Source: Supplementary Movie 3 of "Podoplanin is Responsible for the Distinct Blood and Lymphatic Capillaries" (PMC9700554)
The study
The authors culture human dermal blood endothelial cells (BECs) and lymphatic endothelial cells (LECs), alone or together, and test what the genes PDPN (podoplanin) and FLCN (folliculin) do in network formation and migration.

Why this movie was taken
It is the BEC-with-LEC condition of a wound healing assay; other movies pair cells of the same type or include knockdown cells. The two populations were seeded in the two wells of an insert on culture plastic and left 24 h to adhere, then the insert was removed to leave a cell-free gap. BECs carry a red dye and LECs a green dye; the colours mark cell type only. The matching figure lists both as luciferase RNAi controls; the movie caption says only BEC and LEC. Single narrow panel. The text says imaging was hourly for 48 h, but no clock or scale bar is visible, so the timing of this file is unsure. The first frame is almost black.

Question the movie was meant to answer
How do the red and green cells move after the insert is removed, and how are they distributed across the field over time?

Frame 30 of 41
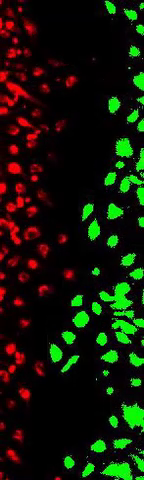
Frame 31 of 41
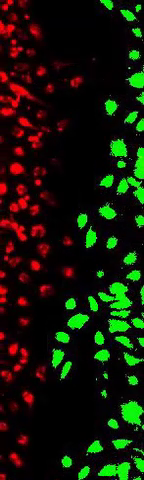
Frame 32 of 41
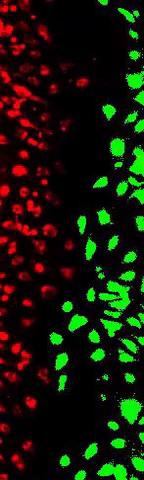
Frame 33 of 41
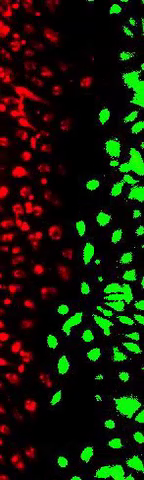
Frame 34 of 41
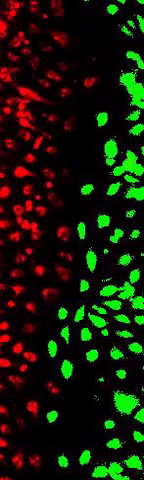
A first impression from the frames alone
The first-arriving LECs give ground after the BECs arrive. The LECs reach farthest across near the lower part of the gap. The notes measure one leader backing off by about 14% of the width (frames 29–37) and another by about 13% (frames 35–40), while BECs move into some of the vacated space. A free edge normally does not retreat into its own population. As inference, BECs may displace LECs through asymmetric contact inhibition or higher crowding pressure, so the final border would record a contest and not just a meeting point.

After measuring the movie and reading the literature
Front cells back off on meeting opposing cells
Three lymphatic leader cells in one movie back off by about a seventh of the field width after meeting oncoming blood-vessel cells, but leaders facing their own kind also back off (4 of 15 tracks here against 6 of 29 in the lymphatic-only movie), so a special yielding to blood-vessel cells is not shown.

First, what could not be tested: LECs beside an empty gap for the same time, reversed densities, and replicate fields. Each condition has one movie.

When lymphatic endothelial cells (LECs) meet blood endothelial cells (BECs), three leaders really do back off. One moves from x 54 to 74 px over frames 29-37 (14% of the width), another from 50 to 69 px over frames 35-40 (13%), a third from 62 to 82 px; all are visible by eye. Stage drift is excluded: a fixed speck holds position to about frame 30, and the two populations move in opposite directions.

The event is local and partly reversible. The first leader regains nearly half its loss by frame 41. The mean lower LEC front stalls near 67 px without reversing. In frames 33-37 leaders move back at 1.3 px per frame while LECs behind advance at 3.4, slowing to 1.2 by the end. That is compaction at a front more than a population being pushed back.

Nearness matters. By track means, 0 of 46 LEC entries beyond 32 px retreat; at 22-32 px a third of 12 do, and below 22 px about a quarter of 11, with a mean near zero. Two single windows began farther out, one of them a suspect link. Distance and time are confounded, and contact is inferred because the dye shows only cell bodies.

The claim that BECs displace LECs is not supported by its control. At close range 4 of 15 LEC tracks retreat here, 6 of 29 in LEC:LEC (mean advance p=0.64) and 6 of 40 in BEC:BEC (p=0.37). The red-green asymmetry in movie 3 (p=0.13) is matched in LEC:LEC (p=0.019), where type cannot explain it. Against me: these tests are weak, tracks in a field are not independent, BECs gain more than LECs in all three BEC-against-LEC movies, and fewer BEC fronts than LEC fronts retreat far in movie 3 (2 of 47 against 5 of 42). A modest BEC effect remains possible.

In movie 5 (podoplanin-deficient LECs by Fig. 5e; the caption disagrees) the green front is carried back (22 of 41 tracks). It had nearly stalled before contact and shows fragments, so poor cell health is a simple reading. Movie 4 shows 2 of 18.

The source paper already says that cells change direction on first contact but plots only overlap; the follow-up measures absolute boundary displacement. Heterotypic repulsion and density-driven borders are established in other cells. I read this as ordinary contact inhibition plus jamming, about 65% likely; mechanism is untested.

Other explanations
1. Asymmetric BEC-over-LEC repulsion or displacement (the reader's reading): about 20%. For: BECs gain more than LECs at close range in 3 of 3 BEC-against-LEC movies, two of them knockdowns. Against: in movie 3 the difference is p=0.13; an asymmetry of the same size (4.4 px) appears in LEC:LEC, p=0.019, where both sides are one type; the mean lower LEC front never reverses. The reader's refutation (LEC leaders retreat as often without BECs) is met as far as 15 and 29 tracks can tell, but that control has an opposing LEC sheet, not an empty gap.
2. Crowding pressure from denser BECs: about 12%. For: density behind the front about 31 BEC vs 22-23 LEC per 10,000 px, and denser sheets displace sparser ones in PMC9276766. Against: LECs behind the leaders move toward the BECs; lower-half totals are LEC 36-47, BEC 22-43; in movie 5 the denser side in frames 22-30 (green 38-42 vs red 30-34) is the one that yields, with densities near equal after that. Merged saturated green blobs make green densities underestimates. Border drift was not regressed on local density band by band: one field gives too few bands.
3. Drift, mis-linking or dye thresholding: about 3% for the three leaders, which are visible by eye.

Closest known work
Nearest opened: PMC9700554 (source, passages): cells change direction on heterotypic contact. Left as new: only that a few LEC leaders reverse, with size and timing, and that same-type fronts do so too in one movie each.
PMC10258918 (passages opened): same BEC/LEC pairing; measures boundary fractality and absolute boundary displacement, so the side that yields is not in that measure; no leader retreat in the passages read.
PMC9276766 (passages opened): colliding epithelial sheets; denser or wider sheets displace others even when genetically identical; symmetric controls fluctuate with little drift.
PMC6589087 (passages opened): fibrosarcoma cells repelled backward by epithelial cells across a 500 um gap, EphB2-dependent; same geometry, other cells.
PMC5550979 (passages opened): EphB2/ephrinB1 heterotypic repulsion stronger than homotypic, both present; border shift from asymmetric migration.
PMC7757824 and PMC7478896 (not opened; abstract openings): model of colliding monolayers; EphrinB2-EphB4 in LEC junctions.

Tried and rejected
Stage drift. LEC retreat specific to BECs: not supported against LEC:LEC and BEC:BEC with the same tracker. Largest-retreat counts per front track (5 of 42 in movie 3, 5 of 37 LEC:LEC, 4 of 44 BEC:BEC at 10% width or more) agree, but were not the main test because merged saturated green invites mis-links, and one movie 3 hit (frames 21-28, 101 px from any BEC) is suspect. BEC fronts in movie 3 also have retreats of that size, 2 of 47, fewer than LECs: this leans toward the rival. The two-colour border is noisy in upper bands. A check's 18 px cut-off was too tight for movie 3. LEC retreat beside an empty gap could not be tested; pre-contact front cells stand in.

